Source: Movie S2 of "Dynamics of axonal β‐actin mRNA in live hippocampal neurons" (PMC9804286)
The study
The authors film single β-actin mRNA particles in living cultured hippocampal neurons from MCP × MBS mice and compare their movement in axons and dendrites. In these mice every endogenous β-actin mRNA carries 24 MS2 stem loops and can bind up to 48 GFP molecules, so one mRNA can be seen as one spot.

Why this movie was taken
It is the axon example for the axon-dendrite comparison. Neurons were grown in a microfluidic device whose 500-µm channels let only axons reach the far side, where filming was done. One panel, one channel (GFP), HILO microscopy, apparently shown inverted, so brighter GFP looks darker. No drug treatment is mentioned. The caption says 20 frames per second; the printed clock runs from 00:00 to 02:20 in the usable frames (probably min:s), which does not fit easily with that rate or the stated imaging time of about 1 min, so timing and exact movie number are somewhat unsure. No scale bar is visible in the frames supplied.

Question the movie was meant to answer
How, if at all, do β-actin mRNA particles move in an axon over time?

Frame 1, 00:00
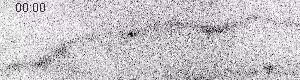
A hippocampal axon, far from its cell body, holds a β-actin mRNA particle in its shaft, poised either to be carried or to stay put. In neurons generally, this message is packaged with RNA-binding proteins such as ZBP1, which recognises a zipcode in its 3′UTR. Kinesin and dynein can haul such particles along microtubules, which in axons point plus-end outward, and local translation then supplies actin to growth cones, branches and presynaptic sites. Here each endogenous transcript carries MS2 loops that gather MCP-GFP, so an mRNA stands out as a compact spot against unbound reporter in the cytoplasm. The experiment asks whether axonal particles are driven, diffuse within the narrow shaft, or are held in place.

At this moment the axon is a thin, winding process faintly filled with GFP, and one compact, strong spot sits on it, most likely a β-actin mRNA particle; its brightness alone does not establish how many transcripts it contains. Longer, more diffuse stretches along the shaft probably reflect free MCP-GFP in thicker or better-focused segments, though unresolved particles could contribute. A second, weaker concentration lies away from this axon, perhaps in a neighbouring one. Particles this sparse would be easy to follow, but one frame cannot reveal motion, and which way the cell body lies is not evident.

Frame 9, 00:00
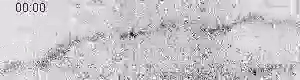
The β-actin mRNA particle stays in place on the axon: the compact spot keeps its position along the shaft throughout this interval, while the clock still reads 00:00. That it persists from frame to frame supports a real particle rather than a flash of noise. In neurons generally, motor-driven mRNA particles move at roughly a micrometre per second, so over so brief an interval a stationary spot could be tethered, perhaps to actin or microtubules, or simply diffusing too little to see. It does not yet distinguish these, nor exclude a transport pause.

The diffuse GFP along the shaft changes texture but no discrete particle can be followed out of it; compression has replaced much of the fine grain, so those changes are not evidence of movement. The neighbouring process holds two concentrations a short way apart, which brighten unevenly from frame to frame. Averaged over this interval, both stay where they are, so this is not one particle travelling from one site to the other.

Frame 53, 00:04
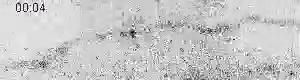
The β-actin mRNA particle is still not being carried along the axon. Over about four clock seconds it only wobbles back and forth by less than its own width, and ends almost where it began. A motor-driven run at about a micrometre per second, if the clock is real time, should have taken it several axon widths away, so sustained kinesin or dynein transport is unlikely here. The particle is probably confined, either anchored to the cytoskeleton or to another local structure, or diffusing slowly in crowded axoplasm. A longer pause between runs remains possible.

The spot weakens briefly near the end and then recovers in the same place, which fits focus or signal fluctuation better than loss of the mRNA. A fainter patch beside it comes and goes, too inconsistently to count as a second particle or as splitting. In the neighbouring process the main concentration flickers but, averaged over these seconds, stays put and is broader than the particle. It may be a varicosity rich in free MCP-GFP, and there is still no evidence of transport there.

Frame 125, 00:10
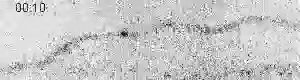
The β-actin mRNA particle makes its first clear move along the axon. It holds its place from 00:04 to about 00:09, then between 00:09 and 00:10 shifts by slightly more than its own width toward the sloping stretch of shaft. The axon's bends stay where they were, so the particle moved within the axoplasm rather than being carried by drift of the whole process. The spot remains single and compact, with nothing comparable left at its old site.

This weakens permanent anchoring: the particle was probably held by a reversible contact, or trapped in a crowded pocket, and then slipped free. A short motor-driven step could look the same as a diffusive hop in a narrow shaft, and one displacement cannot separate them; continued travel in the same direction would favour a motor, whereas reversal would favour diffusion or a change of motor. Whether this shift is toward the cell body or away from it remains unknown.

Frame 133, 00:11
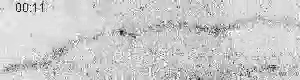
The β-actin mRNA particle does not follow its recent hop with a run. Over roughly the next clock second it stays at the new site, edging toward the sloping stretch of axon by less than half its own width, which is within the wobble it showed earlier. Sustained motor transport at about a micrometre per second should have carried it clearly farther, if the clock is real time, so the hop looks more like brief release followed by renewed confinement. The particle has probably met another reversible contact or crowded pocket in the axoplasm. Because the small drift keeps the hop's direction and has not reversed, a short, stalled motor step remains possible.

The particle stays compact. A faint streak on the side it came from changes shape from frame to frame, so it is not evidence of a second mRNA or of splitting; it may be diffuse reporter in the shaft.

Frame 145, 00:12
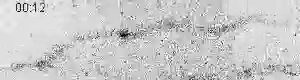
The β-actin mRNA particle reverses within its pocket of axoplasm instead of continuing in the direction of its hop. It holds still at first, then its signal weakens and smears along the shaft. When it recovers, its centre lies back toward the side it came from, by somewhat less than its own width, and it then edges slightly the other way. The axon's bends stay put, so this is probably movement within the shaft, although the smeared signal makes the exact distance uncertain.

This loss of direction weakens the stalled motor step considered earlier. It fits local, back-and-forth diffusion better, limited by crowding or by loose, reversible contacts with the cytoskeleton. Brief engagement of opposing motors could also produce it.

The spot ends broader, with a tail along the axon. That could be motion or focus blur, or nearby diffuse MCP-GFP, and compression makes its shape unreliable, so it does not show the particle splitting or gaining another mRNA.

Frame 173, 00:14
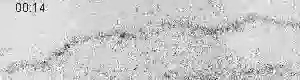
The β-actin mRNA particle makes a short round trip within its stretch of axon. From 00:12 into 00:13 its compact spot shifts by roughly its own width away from the sloping stretch, back toward the side it occupied before its earlier hop. It then returns, and by 00:14 lies close to where this interval began. The shaft's bends stay put, so the particle is moving within the axoplasm.

With no net progress and another reversal, confined diffusion becomes the better explanation: the particle probably explores a small pocket bounded by crowding, or swings on a loose, reversible tether. The earlier hop may itself have been one such excursion rather than release from one site and capture at another. A brief tug-of-war between kinesin and dynein remains possible.

The spot weakens markedly around 00:14, as it has done before, which makes its final position less certain. Defocus or compression could explain this, so it is not evidence of mRNA decay or of MCP-GFP leaving the message.

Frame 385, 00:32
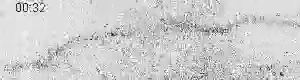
The β-actin mRNA particle works its way along the shaft toward the slope in a series of back-and-forth steps. It first darts the other way, about one and a half widths between 00:15 and 00:17, regaining the site it held at the start of the movie. It then retreats, rests about two widths nearer the slope from 00:20 to 00:26, and by 00:32 lies a further one and a half widths along. The spot is weak at 00:26 and around 00:28–00:30, but its successive positions connect, so this is probably one particle throughout.

From its farthest point it travels three to four widths in about 15 clock seconds, far slower than a motor run at about a micrometre per second. Repeated small reversals fit diffusion in crowded axoplasm broken by transient contacts, although brief motor steps could be hidden among them. The wider range argues against one short, fixed tether.

A second, much weaker concentration remains on the shaft at about the particle's first site after it has left. It holds still and could be a dimmer mRNA or a local pocket of MCP-GFP.

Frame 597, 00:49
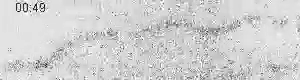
The β-actin mRNA particle goes through another cycle of holding and hopping without being carried away. From 00:32 until just before 00:41 it stays within a small fraction of its width. It then hops a little over one width away from the slope, rests there until 00:45, and within about a clock second hops back roughly two widths, passing its earlier site. It lies there, two-thirds of a width nearer the slope than at 00:32, through 00:49, when the spot is faint and broad.

Eight near-stationary clock seconds are longer than the particle's own mobile periods would predict, so a transient contact, perhaps with cytoskeleton or a local structure, probably holds it between moves. Each hop could be diffusion after release or a brief motor step; opposite directions favour diffusion or a change of motor. The fading at 00:49 resembles earlier recoverable dips, so it does not show mRNA loss.

The weak second concentration stays at the particle's original site until about 00:45 and then sinks into the shaft signal. Because it does not move with the particle, it is a separate accumulation, whether another mRNA or reporter held locally.

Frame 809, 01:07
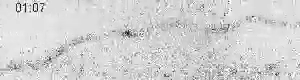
The β-actin mRNA particle makes its longest and fastest move so far, more than three widths along the shaft in about two clock seconds. It wanders within less than a width of its 00:49 site until 00:56. It then travels steadily away from the slope, is seen at intermediate positions, and by 00:59 is back at the site where the movie began. It rests there until about 00:65 on the seconds count, that is 01:05, hops about one width back toward the slope, and at 01:07 is a strong compact spot again. The axon's bends hold their place, so drift of the process is not the cause.

This stretch looks different from the jittery hops before it because the particle hardly reverses until it stops. If the spot is near the optical limit, it covered roughly a micrometre at about half a micrometre per second, within the range reported for β-actin granules moved in axons (PMC6139529). A short run on a microtubule motor is therefore plausible, though a lucky diffusive excursion cannot be excluded from one event. Its ending at a previously occupied site hints that something there captures the particle.

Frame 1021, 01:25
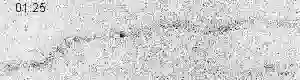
The β-actin mRNA particle is mostly held in place, with one small hop between two resting sites. From 01:07 to 01:13 its compact spot barely moves. By 01:16 it lies a little under one width nearer the slope, and it stays there through 01:25, wobbling by only a small fraction of its width. The axon's bends hold their place, so the particle shifted within the shaft.

This is the clearest hold-hop-hold sequence so far, because the spot stays trackable throughout, weakening only around 01:13. Nine quiet clock seconds after the hop favour a reversible contact, perhaps with cytoskeleton or a local structure, over continuous free diffusion. If the spot is near the optical resolution limit, the hop is probably only a few tenths of a micrometre. A motor could cover that in under a second, so a brief step remains possible, but no run follows. The signal's persistence shows the message still bound by MCP-GFP, but not whether it is being translated.

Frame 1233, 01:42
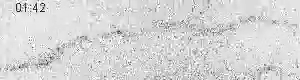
The β-actin mRNA particle stays held at the site it reached by 01:16 until just before 01:40, its longest rest so far, then makes one small hop. Its spot remains strong and keeps within a small fraction of its width through 01:38. At about 01:40 it shifts some two-thirds of a width toward the slope and stays at the new position through 01:42. The axon's bends show no matching shift, and the step is several times larger than the wobble during the hold.

Roughly 24 clock seconds at one site strengthen the case for a reversible attachment, probably to cytoskeleton or another local structure, because the diffusion seen in its mobile periods should have spread it farther along the shaft. The abrupt step suggests brief release and recapture nearby, or a small shift of the anchor itself. A motor-bound but stalled particle remains possible.

The spot is weaker after the step. A change of focus or bleaching of the reporter could explain this, so it is not evidence that the message has been lost.

Farther along the axon, GFP concentrations change shape without forming a trackable particle. In the neighbouring process, the broad concentration seen from the start stays in place.

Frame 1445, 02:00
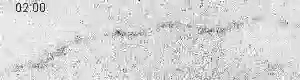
The β-actin mRNA particle remains held at the site it reached by 01:40, with no net travel over these 18 clock seconds. Its spot is weaker than before but recurs at the same place on the shaft. It is faint and broad at 01:48 and lost around 01:51, then lies less than half a width away from the slope from 01:53 to 01:54. By 01:55 it is back at its resting position, and it is at its strongest there from 01:55 to 01:57 before dimming again. The small displacement and return could be an excursion on a loose tether, but they are close to what blur or compression might produce.

Counting the neighbouring site reached by 01:16, the particle has stayed within about one width for some 44 clock seconds. Repeated return to one place favours a reversible tether or a tight axoplasmic pocket over unrestricted diffusion, though the attachment partner is unseen. The strong recovery at 01:55 argues that the earlier dimming was not loss of the mRNA. Such retention could keep the message available for local translation, but nothing here reports protein synthesis. No second particle can be followed along the shaft.

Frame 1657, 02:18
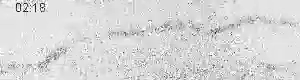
The β-actin mRNA particle stays retained at the site it has occupied since 01:40. Its signal is dim and broad from 02:03 to 02:09 and briefly lost in the shaft around 02:06, but averaged over these seconds it remains at the same place. A stronger compact spot returns there at 02:12, and the particle keeps within a small fraction of its width until 02:18, when the spot has faded again. That recovery makes mRNA loss an unlikely cause of the earlier fading; the last dip has no recovery yet to judge by.

Since 01:16 the particle has moved no more than about one width in roughly a minute of clock time. If the spot is near the optical limit, free diffusion over that time would need a coefficient near 0.001 µm²/s, about a hundredfold below the 0.1–0.4 µm²/s reported for β-actin mRNA in fibroblast cytoplasm (PMC4764586). Reversible tethering or tight confinement therefore fits best, even if the clock overstates the time. Elsewhere along the shaft, GFP concentrations shift without forming a trackable second particle.

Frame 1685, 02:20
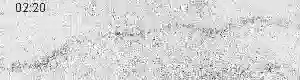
The β-actin mRNA particle is still held in place as the movie ends. Its compact spot recovers almost immediately after the 02:18 fade and stays at the same point on the shaft through 02:20, varying by only a small fraction of its width before weakening in the last frame. That recovery settles the open question about the 02:18 dip: the mRNA had not been lost. No excursion is seen in these two seconds, favouring a tight attachment or small pocket over a loosely swinging tether, at least for this stretch.

Over the whole movie, the particle alternates holds with short hops in both directions, becoming more settled in the second half. The one move that resembled a motor run, just before 00:59, carried it only three to four widths and was largely undone afterwards. Reversible tethering, local diffusion and perhaps an occasional brief motor step explain this best. One followed particle cannot show how typical this is of axons. In the neighbouring process a broad concentration, about twice as wide as the particle, has kept its place from start to end; a varicosity rich in MCP-GFP is more likely than a single held mRNA.

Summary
A distal hippocampal axon retains a β-actin mRNA particle, visible because MCP-GFP binds its MS2 loops. In neurons generally, motors can haul such particles along microtubules, while tethering or crowding can keep the message where local translation may use it. Here the particle held its place from 00:00 to about 00:09, then hopped about one and a half widths toward the sloping stretch of shaft by 00:10. It next moved back and forth, revisiting its first site at 00:17 and drifting three to four widths toward the slope by 00:32. It held until 00:41 and hopped both ways by 00:46. Between 00:56 and 00:59 it made its fastest move, over three widths away from the slope to its original site. Hops at 01:05, 01:15 and 01:40 then took it back toward the slope, with long rests between them, including about 24 clock seconds at one site. It stayed near its 01:40 position until 02:20, about two widths from its start. Reversible tethering or tight confinement, interrupted by diffusion and perhaps one short motor run, probably explains this. Repeated recovery after fading argues against mRNA loss.

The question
The movie answers partly. This axonal β-actin mRNA particle moves little: its whole range is about four spot widths, it rests repeatedly and it hops in both directions. The 00:00 and 00:11 frames show the first displacement; 00:32 shows it farther toward the slope; 01:07 shows it most of the way back; 01:42 and 02:20 show it retained, while the axon's bends keep their place. The study's dendrite movie shows the contrast: one particle there crosses tens of spot widths in runs lasting a few seconds, with rests between. Tethering cannot be separated from crowding, nor every brief motor step from a diffusive hop. The printed clock advances one second per 12 frames; if filming was at 20 frames per second, as the caption says, the movie lasts about 84 s and every clock interval is overstated by two-thirds. That, and the missing scale, make speeds approximate. One particle cannot represent axons generally.

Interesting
1. The particle switches between rests and moves, and the move before 00:59 may be a short motor run. If the spot is near the optical limit it covered roughly a micrometre at 0.5 µm/s by the clock, faster if the clock overstates time; β-actin granules in other axons average 0.5–0.8 µm/s (PMC6139529). I am confident in the move but only moderately in a motor. Fitting uncompressed tracks for switching states, with microtubules or actin acutely disrupted, would test it.

2. The particle's first site is revisited at 00:17 and from 00:59 to 01:05, and a weak, fixed concentration remains there while the particle is away, until about 00:45. A local feature, such as a presynaptic site or organelle, might favour capture, but chance is possible; confidence is low. Synaptic and organelle markers, with many particles mapped, would test this, and a nascent-peptide reporter could ask whether held messages are translated.

3. GFP stays concentrated in certain stretches of this axon and in one broad spot of its neighbour from 00:00 to 02:20. These may be varicosities holding more free MCP-GFP, or unresolved mRNAs. The unevenness is fairly certain, its cause is not. A volume-filling dye and β-actin single-molecule FISH would distinguish them.

